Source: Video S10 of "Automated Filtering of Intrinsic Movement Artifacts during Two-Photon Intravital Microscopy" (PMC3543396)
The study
The authors wrote an ImageJ macro to process two-photon time-lapse videos from living, anaesthetised mice, in which breathing, heartbeat and muscle or vessel tone can move the tissue. It scores frames against reference frames for removal, and offers options such as alignment, projections and a Kalman filter, which uses previous frames as templates.

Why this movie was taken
It is an example of the Kalman option on lumbar spinal cord imaged through an implanted chronic window. The label reads Thy1-eCFP x CX3CR1-eGFP mouse, Dextran TxR. Cyan/blue is CFP (described elsewhere in the paper as labelling axons), green is GFP (described elsewhere as marking microglia), red is Texas Red-dextran injected to label blood vessels. Left panel: original data; right panel: the same recording after the macro with Kalman filter. Frame interval, duration and scale are not given for this movie, and no injury or treatment is stated.

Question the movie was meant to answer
How do the original and processed recordings compare in image stability, noise and visible detail, and what do the labelled structures do over time?

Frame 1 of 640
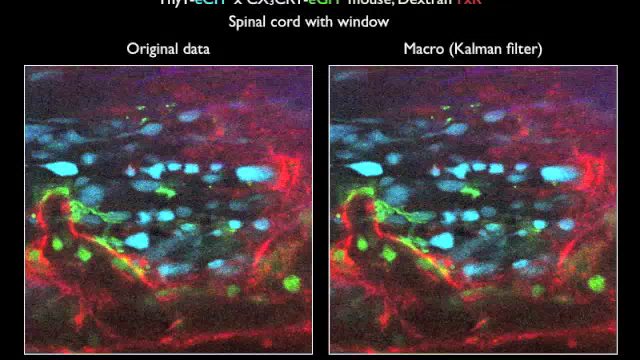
This is the dorsal white matter of a living mouse's lumbar spinal cord, viewed through a chronic window. Long axons normally run here as parallel, continuous cables, microglia survey them with fine branched processes, and vessels supply the tissue. Thy1-CFP fills a subset of axons. CX3CR1-GFP marks microglia, but this promoter is also known to be active in monocytes and in perivascular and meningeal macrophages. Texas Red-dextran reports plasma. The recording asks which cell movements remain once body motion and noise are suppressed.

The axons already look abnormal: CFP sits in swollen ovoids, several lined up in a row like pieces of one fibre. That resembles axonal beading or fragmentation, as in Wallerian degeneration, although an optical section grazing undulating fibres could also break them up, and no injury is stated.

Some GFP cells stretch along the looping vessel-like border and send processes among the axons. Others are round and unbranched, near the vessels and in the darker region beside the axon bundle; these are probably monocytes, macrophages or activated microglia. Dextran traces borders around darker interiors and spreads as haze, so it may lie in vessel walls or have leaked or been taken up by cells. One frame cannot show flow or motility, and the two panels look nearly identical so far.

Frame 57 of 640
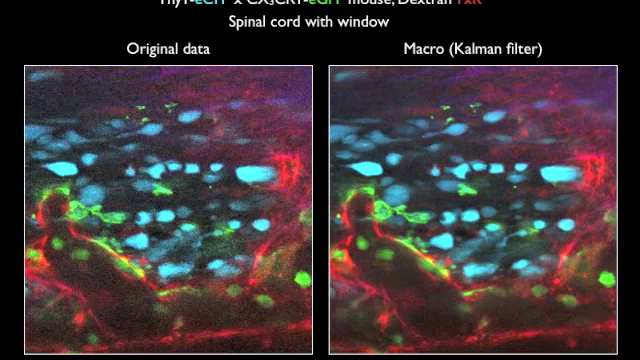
The CX3CR1-GFP cells are moving and remodelling while the axons stay put laterally. The bright round cell at the edge of the axon bundle becomes lobed and irregular, then creeps steadily outward by about one cell diameter. That is amoeboid crawling, typical of a monocyte or macrophage and much less so of a surveying microglial soma. Among the axons, the small central GFP cell keeps its place but retracts and then extends short protrusions, and the cell beside the looping vessel gathers its outstretched process into a thicker, knotted arm. Both resemble actin-driven probing, probably by microglia or macrophages.

The optical plane is also sinking or rising through the tissue: CFP profiles cover about a quarter more area, oblique ones come into view, and the dextran haze shrinks by about a quarter. The round cells that dim in the darker region, the elongated GFP cell that appears along its border, and part of the arm's thickening may therefore be changes of depth.

CFP ovoids hold their spacing, so sideways body motion does not explain the crawling cell, and no new axonal breakup is visible. The Kalman panel is less grainy and keeps these movements.

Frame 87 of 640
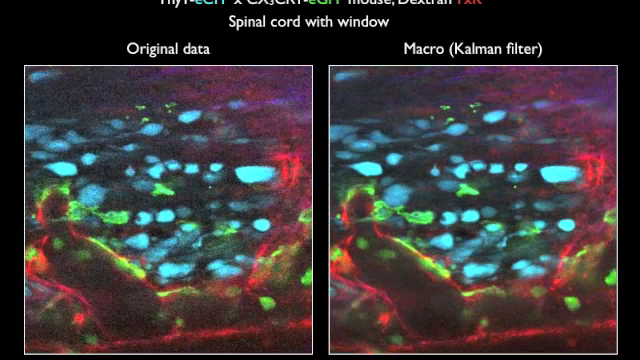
The motile CX3CR1-GFP cells keep crawling and reshaping while the axon swellings hold still, so local cell motility still dominates. The bright amoeboid cell continues outward, lengthens and is now partly out of view. A second rounded cell in the darker region beside the bundle brightens and shifts slightly deeper into that region; crawling or a change in depth could both explain it.

Beside the looping vessel, the GFP cell's arm now ends in a broad lobe joined by a thinner neck, as if cytoplasm were flowing into the leading end, though two touching cells remain possible. The small central cell stays put and thickens its stubby arms, consistent with anchored probing rather than migration.

The CFP ovoids neither split nor move apart, so any axonal damage predates the recording or advances too slowly to see here. A dim oblique CFP segment sharpens, probably from slight focal drift rather than regrowth.

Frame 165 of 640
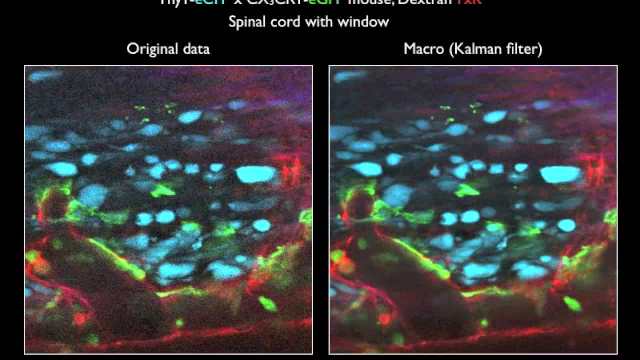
The CX3CR1-GFP cells keep exchanging one shape for another without rearranging the axons. The rounded cell in the darker region beside the bundle stretches into a bright wedge while barely moving; this looks like polarisation of an amoeboid cell, probably a monocyte or macrophage, though no sustained migration follows yet. A fainter round neighbour fades away, and the bright crawling cell at the bundle's edge leaves view.

Beside the looping vessel, the lobed arm first reaches toward the nearby CFP swellings, then dims while its outline persists. It has probably tilted or moved out of the focal plane. A CFP swelling close by also fades and others sharpen, so slow focal drift contributes; this weakens my suggestion that cytoplasm was flowing into the lobe.

The central cell stays anchored and gathers its arms into a compact arrowhead. Two GFP profiles among the axons brighten, by movement or drift. CFP swellings keep their spacing, with no contact-linked fragmentation or visible engulfment.

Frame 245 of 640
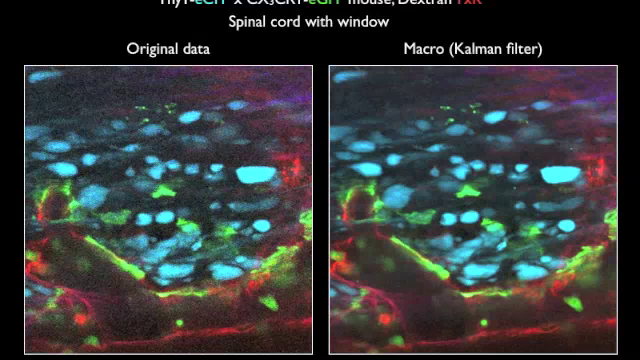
A CX3CR1-GFP cell among the axons is now actively probing its surroundings. Starting as a compact cap on the oblique CFP profile, it sends out a curved process that becomes a pointed, bright wedge directed toward the paired CFP swellings. The nearby swellings keep their position and shape, so local actin-driven protrusion explains this better than tissue motion. It is probably a microglial cell or macrophage sampling abnormal axons, but the frames show no engulfment, and apparent contact could be overlap in depth.

The central cell reshapes its arrowhead into a three-pointed body without leaving its place. Beside the bundle, the polarised cell shortens and becomes irregular with almost no net movement, so its elongation did not lead to migration.

By the looping vessel, the neck joining the GFP-lined wall to the broad lobe fades. The lobe may be a separate cell, or the connection may have left the focal plane. GFP cells stretched along the border barely change, which fits a more sedentary perivascular or meningeal population.

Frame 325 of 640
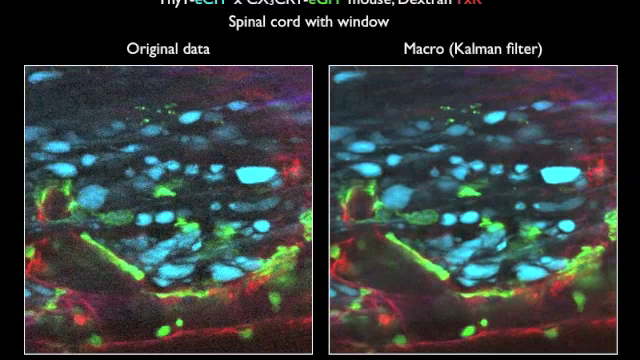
The CX3CR1-GFP cells stay busy, with the most turnover in the darker region outside the axon bundle. Beside the small round cell, a GFP sliver appears on the dextran-marked border from about frame 261 and fattens into a full-sized bright cell while shifting only about half a diameter. It therefore probably rose through or along the border into focus at that spot, rather than crawling in from the side. Farther along the same border, a dimmer GFP cell overlapping the dextran comes into view and crawls toward the small round cell by about one and a half diameters. The formerly polarised cell dims and narrows into a tapered shape, by reshaping or loss of depth.

Among the axons, the probing cell's wedge becomes a small, branching tip joined to the body by a narrower neck, while its body stays on the oblique CFP profile. This fits anchored sampling rather than migration. The central cell keeps its compact body, but a faint process appears toward the row of CFP swellings. The dim lobe near the looping vessel rounds into a smooth oval, supporting its being a separate cell.

CFP swellings remain in place, with no visible uptake of axonal material. GFP along the oblique border hardly changes in width, and the plane is still drifting, so this population shows no clear movement.

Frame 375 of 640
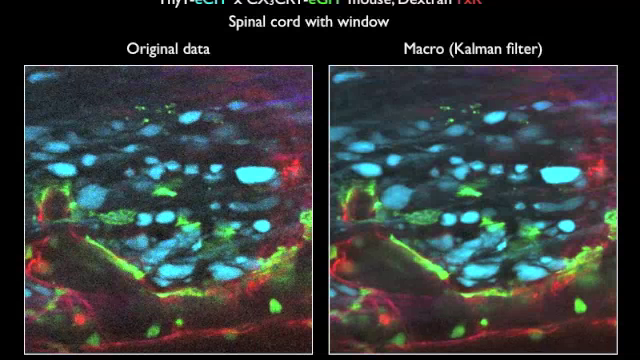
The CX3CR1-GFP cells in the darker region outside the axon bundle are moving furthest, probably as amoeboid monocytes or macrophages. The bright cell beside the small round one elongates, then crawls steadily away along the dextran-marked border by roughly a cell diameter, dimming as it goes, perhaps by changing depth. Its round neighbour stays put, so sideways tissue drift does not explain the separation. Farther along, the dimmer border cell advances in the same direction by nearly two diameters, toward the small round cell. The tapered cell nearer the bundle brightens and draws into a compact body slightly farther from the axons. Its earlier dimming was therefore at least partly a change of depth or shape, not departure.

Among the axons, the probing cell stays on the oblique CFP profile while its branching tip shortens and broadens, and the central cell flattens in place.

From about frame 371 the optical plane begins to shift faster, back toward one seen earlier: dextran-marked borders and haze strengthen together, and a CFP swelling beside the oblique border brightens again. The more tapered oval lobe by the looping vessel and the thinner GFP lining at the end belong at least partly to that shift. CFP swellings keep their arrangement, with no visible breakup or engulfment.

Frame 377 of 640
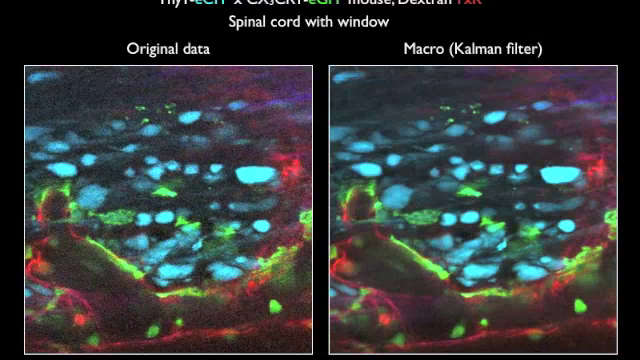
The tissue is shifting through the optical plane, so the biggest change here belongs to the cord as a whole and not to its cells. The shift began a few frames earlier and is at its fastest: dextran-marked borders and haze gain a few per cent more area over these two frames, while CFP swellings move sideways by almost nothing. The view is returning toward a depth seen about a hundred frames ago. The cause is not visible; relaxation of the spine or muscles, a change in vascular tone, or a focus shift could each do it, whereas a single regular breath or heartbeat fits less well because the change runs one way over many frames.

The CX3CR1-GFP cells show no separate movement over so short a step. The round cells outside the bundle keep their positions, and the probing cell keeps its short, broad tip on the oblique CFP profile. Changes in GFP outline or brightness at this moment should be read as changes of depth first.

The two panels differ in timing. The filtered view changes four to five times more than it usually does between neighbouring frames, so the shift passes through the filter, about two to four frames behind the original.

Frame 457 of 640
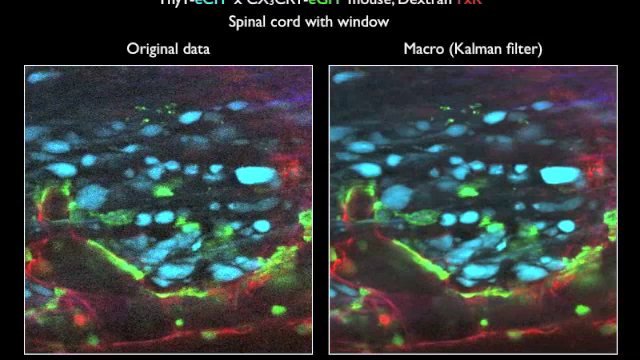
The CX3CR1-GFP cells outside the axon bundle keep turning over while the optical plane shifts until about frame 391 and then creeps back. The small round cell reports that excursion: it stays in place, dims by about a third, and recovers. The cell that had crawled away from it along the dextran-marked border keeps fading through the recovery and is lost by about midway, so it probably moved in depth.

The GFP profile farther along that border is a second cell, followed without a break: it crawls steadily toward the small round cell by a little over two diameters. A third GFP cell edges into view at the end of the border behind it. The compact cell nearer the bundle shifts slightly farther away and rounds up, a short amoeboid step.

Among the axons, motility remains anchored. The probing cell gathers into a thick body on the oblique CFP profile, with its branching tip on a narrow neck, and the central cell contracts from a flat triangle into a blunter block.

The oval lobe by the looping vessel regains a neck and then smooths again, and the GFP margin thins and then thickens into clumps. Both follow the plane out and back, so neither is good evidence of remodelling. CFP swellings keep their spacing, still without visible engulfment.

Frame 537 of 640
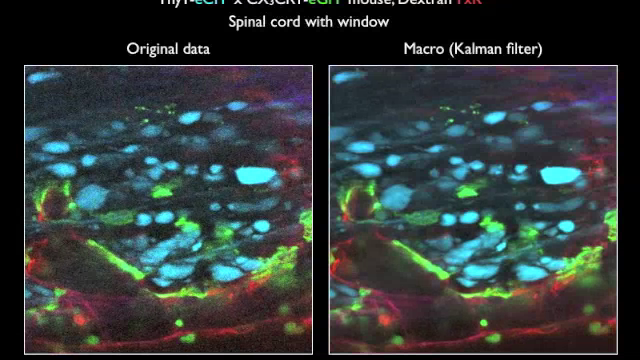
The CX3CR1-GFP cells outside the axon bundle travel along the dextran-marked border and change depth independently. The second border cell keeps its course toward the small round cell, covering about two diameters at a fairly even pace and becoming brighter and rounder. It is a different cell from the one lost earlier, and moves the same way that one did, so the border is carrying traffic in one direction here. It could be crawling along the wall of a vessel or a meningeal sheet; CX3CR1-GFP monocytes are known to crawl along endothelium (PMC5742122), but the frames do not show which side of the wall it is on.

A third GFP cell moves in from the edge of view along the same border by nearly two diameters, then stops and rounds. The compact cell nearer the bundle shifts slightly farther from the axons while fading progressively to a faint round profile. These are two separate cells, both visible at the end. The small round cell holds its place and brightness, so bleaching or general loss of focus is unlikely to explain the fading.

Among the axons, the probing cell thickens the neck to its tip without leaving the oblique CFP profile. CFP swellings and the clumped GFP margin largely persist, with no visible engulfment.

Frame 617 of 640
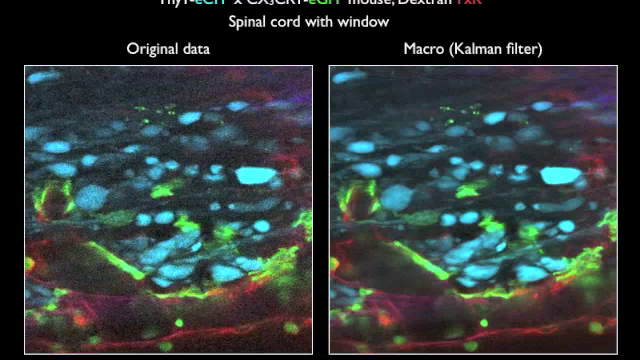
The CX3CR1-GFP cells outside the axon bundle are still moving along the dextran-marked border, and still in one direction. The second border cell reaches the small round one at about frame 567, passes it on the side away from the axons and continues beyond, about two and a half diameters in all. It then dims, probably by sliding deeper. Its round neighbour again stays fixed and bright, so this is migration rather than drift. On the bundle side of the border just ahead of it, a separate diffuse GFP profile slowly brightens, perhaps another cell rising toward focus. The third cell, which had come in from the edge, now stays put and round, and the compact cell nearer the bundle is lost from the plane.

At the far end of the vessel-like border, a GFP profile overlapping the dextran signal emerges at the edge of view partway through and persists; it may be another macrophage or monocyte, but its origin is out of sight.

The GFP cell at the opposite edge of the bundle extends a short protrusion toward the axons late in the interval, and the nearby clumped margin reshapes its outer fringe. The probing and central cells stay anchored, while the oval lobe dims. CFP swellings keep their spacing and size, with no visible axonal loss or engulfment.

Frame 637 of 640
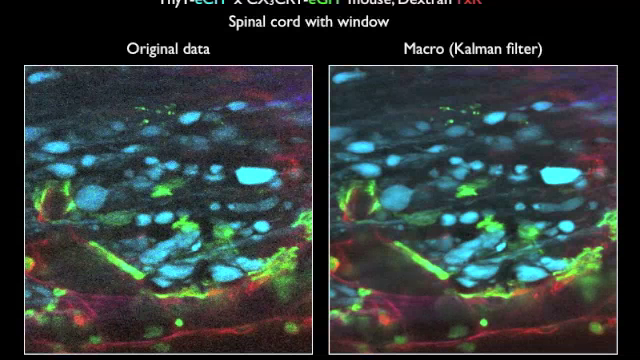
The CX3CR1-GFP cells keep moving and reshaping over this short closing interval while the axons stay still. The border cell that had passed the small round one slides on by only about half a diameter, on the side of the border away from the axons, and keeps fading, which fits continued crawling out of the focal plane. The diffuse GFP profile nearer the bundle is a separate object: it brightens slightly without clear travel, as if another cell were slowly coming toward focus. The bright round neighbour does not move, so tissue drift is unlikely to explain either. A second diffuse GFP profile, outside the clumped margin, also becomes clearer, perhaps for the same reason.

Among the axons, the probing cell's tip and neck merge into a thicker, lobed body on the oblique CFP profile, and the central cell's outline becomes more pointed. Both are anchored remodelling, probably driven by actin.

CFP swellings keep their places and shapes, with no visible engulfment. The original panel is as steady as the filtered one over this interval, so filtering mainly reduces grain here, and the slow cell movements survive it.

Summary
In this living spinal cord, mobile CX3CR1-GFP immune cells move around a laterally fixed framework of CFP axons and dextran-marked borders. Three behaviours coexist. Outside the axon bundle, probable monocytes or macrophages crawl. One leaves the bundle edge and is out of view by about frame 125. Three others use one dextran-marked border and all travel the same way: the first crawls off by a diameter over 325–375 and is lost by about 421; the second is followed from about 261 to the end, covering about ten diameters at a nearly even pace and passing a small stationary GFP body at about 567; the third enters from the edge and stops by about 520. Among the axons, probable microglia or macrophages remain anchored; one extends a process by 245, branches it by 325 and thickens into a lobed body by 637. Elongated GFP cells lining the borders persist.

CFP swellings are present from frame 1 and keep their arrangement, with no visible fragmentation or engulfment. The plane drifts through most of the movie, fastest before 165. It reverses abruptly at about 371–391, to a depth last seen near frame 220, and has mostly returned by 457. Dextran haze, the looping vessel, the lobe beside it and the clumped margin change with it, so their changes are weak evidence of biology. Without a frame interval, I cannot give speeds.

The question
The movie answers this partly. Noise reduction is clear: both panels are equally grainy at frame 1, the Kalman panel is about 40% less grainy by frames 11–21, and about half as grainy later, so faint CFP profiles and GFP outlines are easier to follow. This fits a filter that needs earlier frames to build its estimate. Slow crawling and probing survive. The cost is a small delay: during the plane shift the filtered panel runs about two to four frames behind, so brief events could be smoothed.

Improved stability is hardly tested. The original already moves sideways by less than 0.1% of the field width between frames and by under 1% over the whole movie. The filter does not remove the one large disturbance, the shift in depth at 371–391. The structures' behaviour is clear qualitatively: GFP cells move, while axon swellings stay. Speed, depth and cell identity remain unresolved.

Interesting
1. CFP axons appear as separate ovoids throughout. Another lumbar cord recording from the same study, with the same reporters and also through a window, shows long, parallel, continuous CFP axons, so ovoids are not inevitable under a window. They could mean pre-existing swelling or degeneration, or oblique sectioning of fibres. I am moderately confident the shapes are real, but unsure of damage. Volume imaging repeated over days, with myelin and axonal-injury markers, would test this.

2. Border traffic runs in one direction, past a small round GFP body that stays within about one pixel of its place. The crawlers could be monocytes on a vessel wall, as reported inside spinal cord vessels, rarely in naive mice and more often after immunisation (PMC5332504), or macrophages in the meninges. The body is only about 60% of their diameter, so it may be a process in cross-section or a cell remnant as well as a resting cell. The direction is certain for these cells; its cause is not. Flow measurement, CCR2 reporters, TMEM119 or P2RY12, and tracking in depth would help.

3. A round dextran-bright body in the darker region persists from frame 1 at nearly constant brightness, even through the plane shift, so it probably extends in depth. It could be a vessel in cross-section or a phagocyte filled with leaked dextran. Dextran elsewhere fades, but at 391 it returns to roughly its level around frame 220, so most of that fade is the changing plane and clearance need not be invoked. Z-stacks, a fresh tracer injection and CD206 labelling would separate these.

